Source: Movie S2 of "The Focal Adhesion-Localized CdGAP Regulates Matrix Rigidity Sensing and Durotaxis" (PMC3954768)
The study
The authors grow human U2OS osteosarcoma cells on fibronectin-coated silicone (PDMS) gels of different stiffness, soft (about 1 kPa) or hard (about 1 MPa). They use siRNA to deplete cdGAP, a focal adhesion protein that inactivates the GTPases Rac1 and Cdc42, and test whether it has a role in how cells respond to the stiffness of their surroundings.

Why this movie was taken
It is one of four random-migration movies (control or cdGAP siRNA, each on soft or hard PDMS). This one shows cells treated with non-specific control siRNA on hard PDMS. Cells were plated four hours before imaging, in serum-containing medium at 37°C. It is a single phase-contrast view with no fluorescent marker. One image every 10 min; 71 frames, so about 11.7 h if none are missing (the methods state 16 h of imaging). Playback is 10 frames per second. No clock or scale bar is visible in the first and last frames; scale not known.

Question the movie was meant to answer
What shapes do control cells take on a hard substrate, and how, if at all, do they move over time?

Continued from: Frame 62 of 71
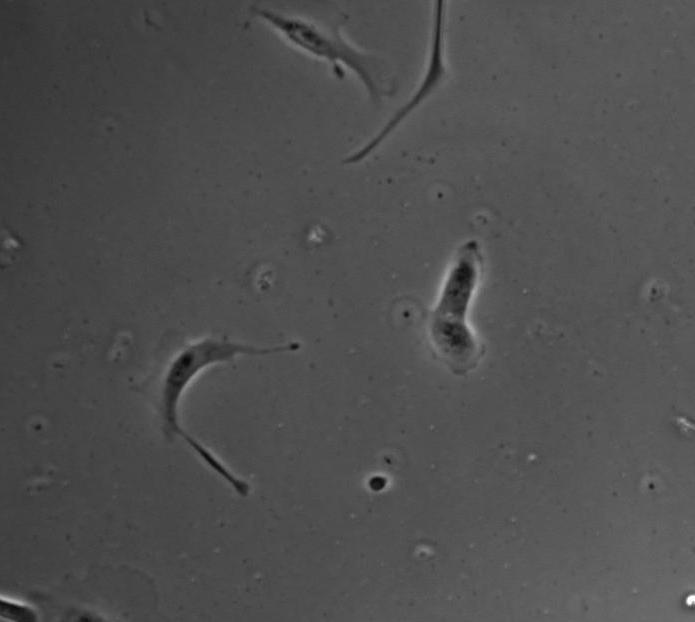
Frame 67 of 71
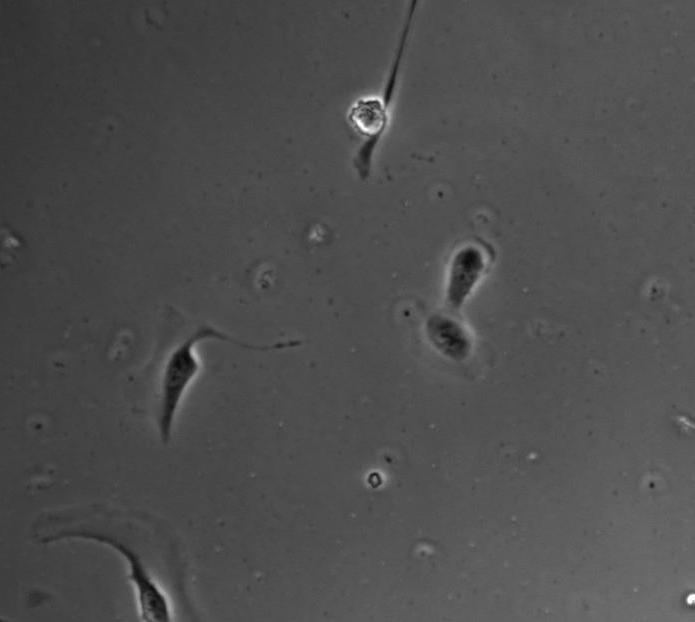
The upright cell, the steadiest migrator so far, abruptly loses its spread shape. Its lower end spreads up to the arm of the upper-edge cell, the neighbour it started beside, and meets or nearly meets it. Within the next 10 minutes, a bright, rough-surfaced ball replaces it, joined to the arm by a thick strand. The arm kinks at the junction, so the strand carries tension, and 10 minutes later the ball has been drawn against it and the arm runs straighter. Sudden rounding with a bright rim fits mitotic entry, and the rough surface, probably blebbing, also fits contractile collapse or early death. Contact may have triggered it or merely coincided; no chromosomes are visible to decide.

The crescent's lower anchor finally slips, then recoils into a short tail without leaving an obvious piece. Its body straightens behind a faint convex lamella while its upper arm drains to a beaded thread. The detached piece turns pale-centred, perhaps dying.

The daughters pull their waist into a narrow neck as the upper one ruffles outward; final separation remains unclear. A new cell enters below behind a broad lamella.

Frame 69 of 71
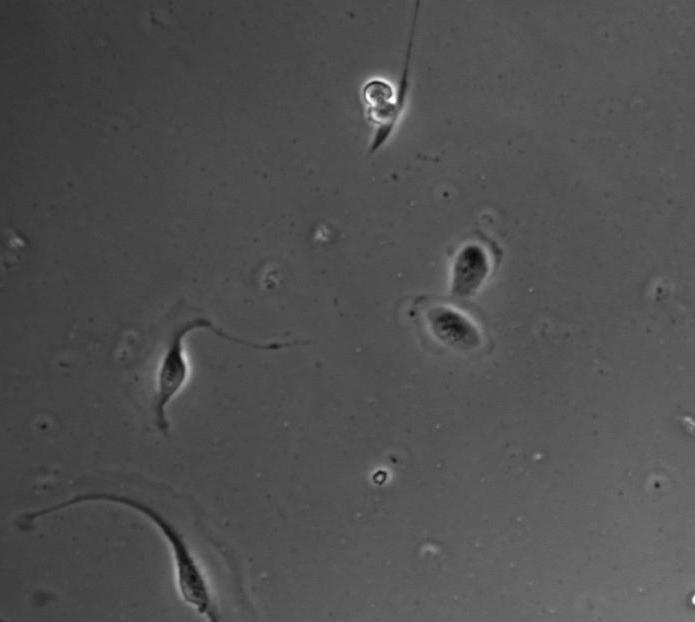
The rounded upright cell changes from one ball into two lobes within 10 minutes, so it is probably dividing. The timing fits: the cleft appears 20–40 minutes after it rounded, close to the 35 minutes from round-up to chromosome segregation in other U2OS cells (PMC4171625) and to the earlier cell's 10–30 minutes as a compact sphere. The upper lobe is smooth and the lower one rough and pressed against the neighbour's arm, so without visible chromosomes a large bleb or early fragmentation is not excluded. Just before, the ball slips toward the arm's foot, which splays, then narrows to a point and pulls back, so that anchorage is yielding.

The daughters of the earlier division lose their narrow neck as the upper one's tail shortens to a blunt end and the lower one spreads a thin margin. They have probably separated, though they still abut and could hide a bridge.

The crescent inches toward its convex side as its upper beads merge or drain inward, while the thread's tip holds. The new lower cell advances behind its broad lamella, and its trailing flank narrows to a knobbed arm, making another arched crescent.

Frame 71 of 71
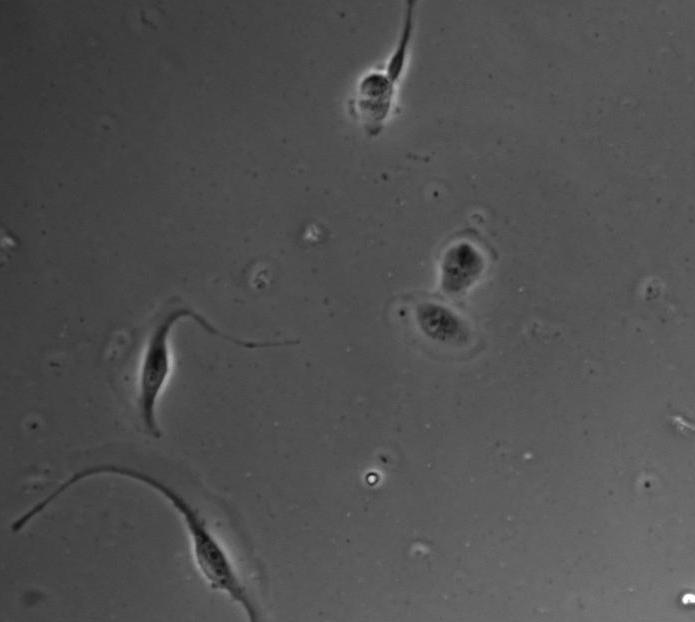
The upright cell's two lobes now behave like daughters, so early death looks unlikely. They meet at a clearer cleft, and within the next 10 minutes they lose their bright halo and darken as adhesion resumes, with small blebs at the margin. Division with rapid respreading is the best reading, although a faint line across the mass does not by itself prove two cells. The neighbour's arm thins at its foot as a swelling moves up it, then retracts to a blunt end above the pair. A dark nub where the foot tip was could be its remnant or a new protrusion.

The lower arched cell shows crescent migration most clearly: its body and arc advance behind the lamella, while the trailing foot narrows but holds. The crescent edges the same way, drawing its bead inward along a still anchored thread. The earlier daughters keep flattening but remain side by side.

Over the movie, these control cells repeatedly form crescents with broad lamellae, and their travel is interrupted by reversals, stubborn rear adhesions and division.

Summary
U2OS cells crawl by pushing out lamellae, probably through Rac-driven actin assembly, gripping fibronectin with adhesions and pulling the body forward with myosin. On this hard gel, front extension and rear release were often out of step. At the start the cells were arched or spindle-shaped and already polarised. During the first 4 h they moved body mass between anchored arms, and the right cell twice reversed an apparent front. Rear processes thinned, recoiled or left strands, and some beads that looked abandoned were still tethered and were taken back. By about 4.5 h the central spindle had become a crescent, and it then migrated slowly through competing fronts and persistent tails. The upright cell advanced behind a broad lamella but changed direction. The right cell rounded loosely at about 4 h, became a compact sphere just before 6 h and divided just after 6 h. Its daughters respread slowly and had probably separated by 11.3 h. The crescent's lower arm snapped at about 9 h. Near 11 h the upright cell rounded beside the arm of the neighbour it had started next to, probably divided 20–40 minutes later, and began flattening. A newly entered arched cell was advancing at the end.

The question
Control cells on hard PDMS mostly become elongated or crescent-shaped, with a thin lamella along the convex side and a concave rear between narrow arms. They also pass through spindle, flattened and, around division, round shapes. They do move, usually toward the convex lamella, but unevenly: fronts compete, polarity reverses and anchored tails delay the body. Frames 1, 14, 34, 61 and 71 show the shapes; frames 17–21 show a reversal and frames 28–37 steady advance. The movie answers the question clearly for shape and qualitatively for movement, but only partly overall, because few cells are present, some leave view and the scale is unknown. Alone, it cannot show what stiffness or cdGAP contributes. Crescents also appear in the study's cdGAP siRNA movie on hard gel, so the shape by itself is not a mark of cdGAP activity.

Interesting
1. A detached piece of the crescent's arm shortened over about 20 minutes (frames 55–57), rounded by frame 59 and was pale-centred from frame 67. It may have resealed and contracted without a nucleus. Detachment is fairly certain, active contraction less so. Membrane and F-actin reporters with a viability dye, plus laser-cut arms with or without myosin inhibition, would test this.

2. The right cell swapped front and rear within about 30 minutes (frames 17–21), and its old arm widened into the new lamella. Existing adhesions might seed new fronts. The reversal is clear, the mechanism a guess. Rac1 and RhoA biosensors with labelled paxillin would show whether adhesions precede Rac activation.

3. The two cells that rounded did so differently. The right cell stayed loosely round for nearly two hours, with dark bodies, probably nucleoli, still visible, before a compact sphere that divided within 10–30 minutes. The upright cell rounded within 10 minutes of close approach to a neighbour's arm and became two-lobed 20–40 minutes later (frames 65–69), close to the 35 minutes from round-up to chromosome segregation in other U2OS cells (PMC4171625). I favour mitosis for it with fairly high confidence; whether contact played any part is a guess. Labelled histone would show when mitosis starts in each case, and many tracked encounters would test whether contact predicts rounding.

